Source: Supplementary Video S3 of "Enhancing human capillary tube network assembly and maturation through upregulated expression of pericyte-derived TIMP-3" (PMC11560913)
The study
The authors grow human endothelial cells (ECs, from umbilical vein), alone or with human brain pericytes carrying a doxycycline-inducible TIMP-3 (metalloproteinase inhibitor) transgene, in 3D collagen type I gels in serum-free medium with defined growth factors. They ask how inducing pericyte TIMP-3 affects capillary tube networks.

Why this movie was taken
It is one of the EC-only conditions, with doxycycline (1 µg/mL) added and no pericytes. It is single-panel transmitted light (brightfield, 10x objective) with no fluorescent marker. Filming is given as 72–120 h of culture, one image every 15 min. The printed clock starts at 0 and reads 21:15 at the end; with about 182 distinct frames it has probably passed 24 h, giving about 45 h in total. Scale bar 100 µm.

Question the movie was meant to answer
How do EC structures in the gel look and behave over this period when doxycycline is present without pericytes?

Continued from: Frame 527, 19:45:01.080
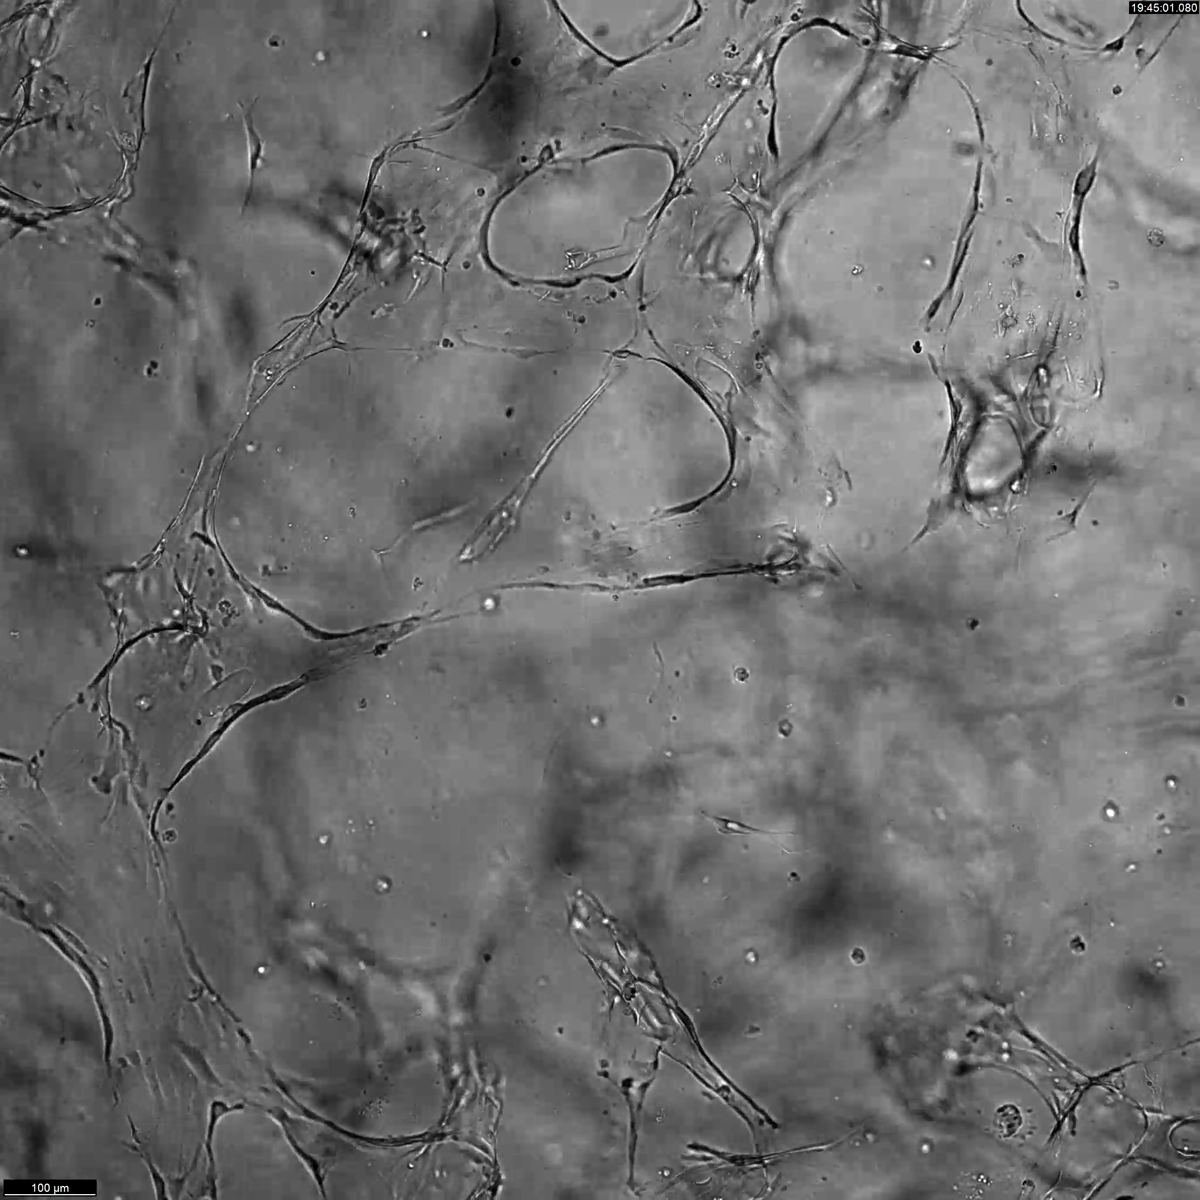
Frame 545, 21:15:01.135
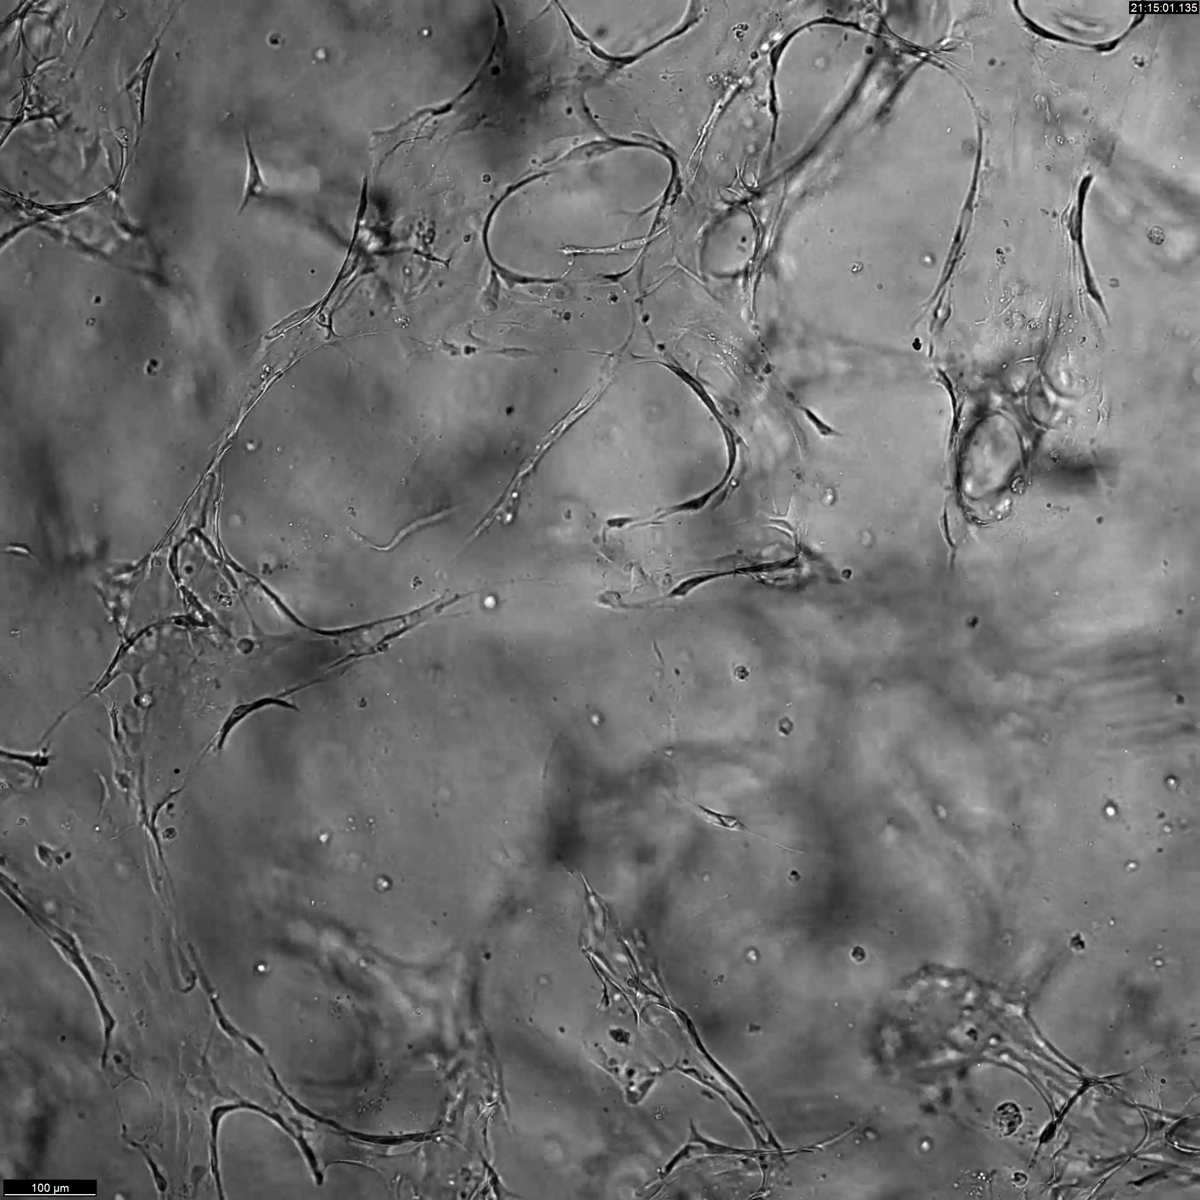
The ECs end filming as they began, breaking and remaking contacts. Within about 15 minutes the central tube's thinned weak spot fails and the right cord's end draws back by only about 30 µm. The freed segment on the other side also lets go of the left limb, shortens by roughly 100 µm, and by 45 h is tethered to the right cord by a curved thread ending in a small bulb. The tube has thus lost its left limb, as expected when actomyosin tension exceeds weak links on both sides. After mid-interval, the curved cell at lower left shortens, leaving only faint fibres at both ends, so its bridge also proves temporary.

The lower diagonal tube's smooth compartments collapse and its side branch withdraws into a granular stump, which weakens my lumen reading there. Its lower end does reach the strand below. A spindle-shaped EC appears beside the arch under the central loop, seems joined to it by a process for about half an hour, then separates.

At far right, the severed left wall extends almost back to its lower part, so that loss was partly reversible. The central loop and far-right oval persist. After about 45 h, doxycycline-exposed ECs without pericytes remain active but have not stabilized overall; without a control, neither absence nor drug can be assigned the cause.

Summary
Human ECs build tubes in collagen I by sprouting, joining and hollowing lumens; in other work, MT1-MMP clears the tunnels, and ECs can then remodel within them without it (PMC9441561). Filming began with an incomplete, branched network, which ECs kept rewiring for about 45 h. By 3 h a sprout had apparently linked to the central tube, but this link was reduced to a thread and lost by 16 h. New links and breaks ran side by side: ECs had reshaped the left loops by 11 h, and by about 22 h had withdrawn much of the lower arch and assembled a wide tube-like structure on the right. Its long left wall later parted and reformed twice, and parted again at 43.75 h. A closed ring there shrank after about 16 h and was a granular clump by 27.5 h. Around 41 h many paths rejoined, including the central loop and left column. By 45 h the central tube had lost its left limb, while the central loop and far-right oval remained. Actomyosin tension acting on weak contacts probably drives the breaks; lumens were never proven.

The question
The movie answers partly. With doxycycline and no pericytes, if the presumed condition is right, ECs remain motile and keep sprouting, joining, retracting and reshaping tube-like structures. Some curved walls last for hours, but the network as a whole does not settle. In-focus structure in the lower centre falls by about half over filming, while the field as a whole stays steady, so the loss is local. EC-only tubes are known to widen and shorten without pericytes (PMC9441561); a wide structure did form here, but no general widening was shown. Doxycycline therefore does not abolish EC remodelling. In bovine ECs on Matrigel it reduced mesh area from 1.56 µg/mL (PMC11994896), just above the 1 µg/mL presumed here, so a milder effect remains possible. Whether it changes the rate, or whether missing pericytes cause the instability, needs untreated and pericyte-containing controls. TIMP-3 action is not tested here.

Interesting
First, small rounded bodies, some probably dead cells, stay in place from 0 to 45 h: 13 that could be followed ended within about 6 µm of where they began, while nearby ECs moved by 100 µm or more. ECs thus seem to remodel through largely stationary collagen, without dragging the whole gel. I am confident; embedded beads or collagen reflection imaging would test local strain.

Second, the upper part of a faint arc stays where the lower arch withdrew, visible at 21.75, 41.25 and 45.25 h. It could be a retraction fibre or a tunnel edge that ECs might reuse; leftover basement membrane is less likely, because EC-only cultures deposit little (PMC9441561). I am confident that it persists, but unsure of its identity; membrane-labelled ECs, laminin and collagen IV staining, and collagen imaging would separate these.

Third, the right-hand ring kept a smooth outline and roughly 3,000-4,000 µm² until about 16 h, then shrank to about 900 µm² by 22 h while still smooth, and collapsed by 27.5 h. Contraction, fluid loss or cell death could explain it. Confidence in the shrinkage is good, in the cause low; lumen dye, a caspase reporter and myosin inhibition would help.

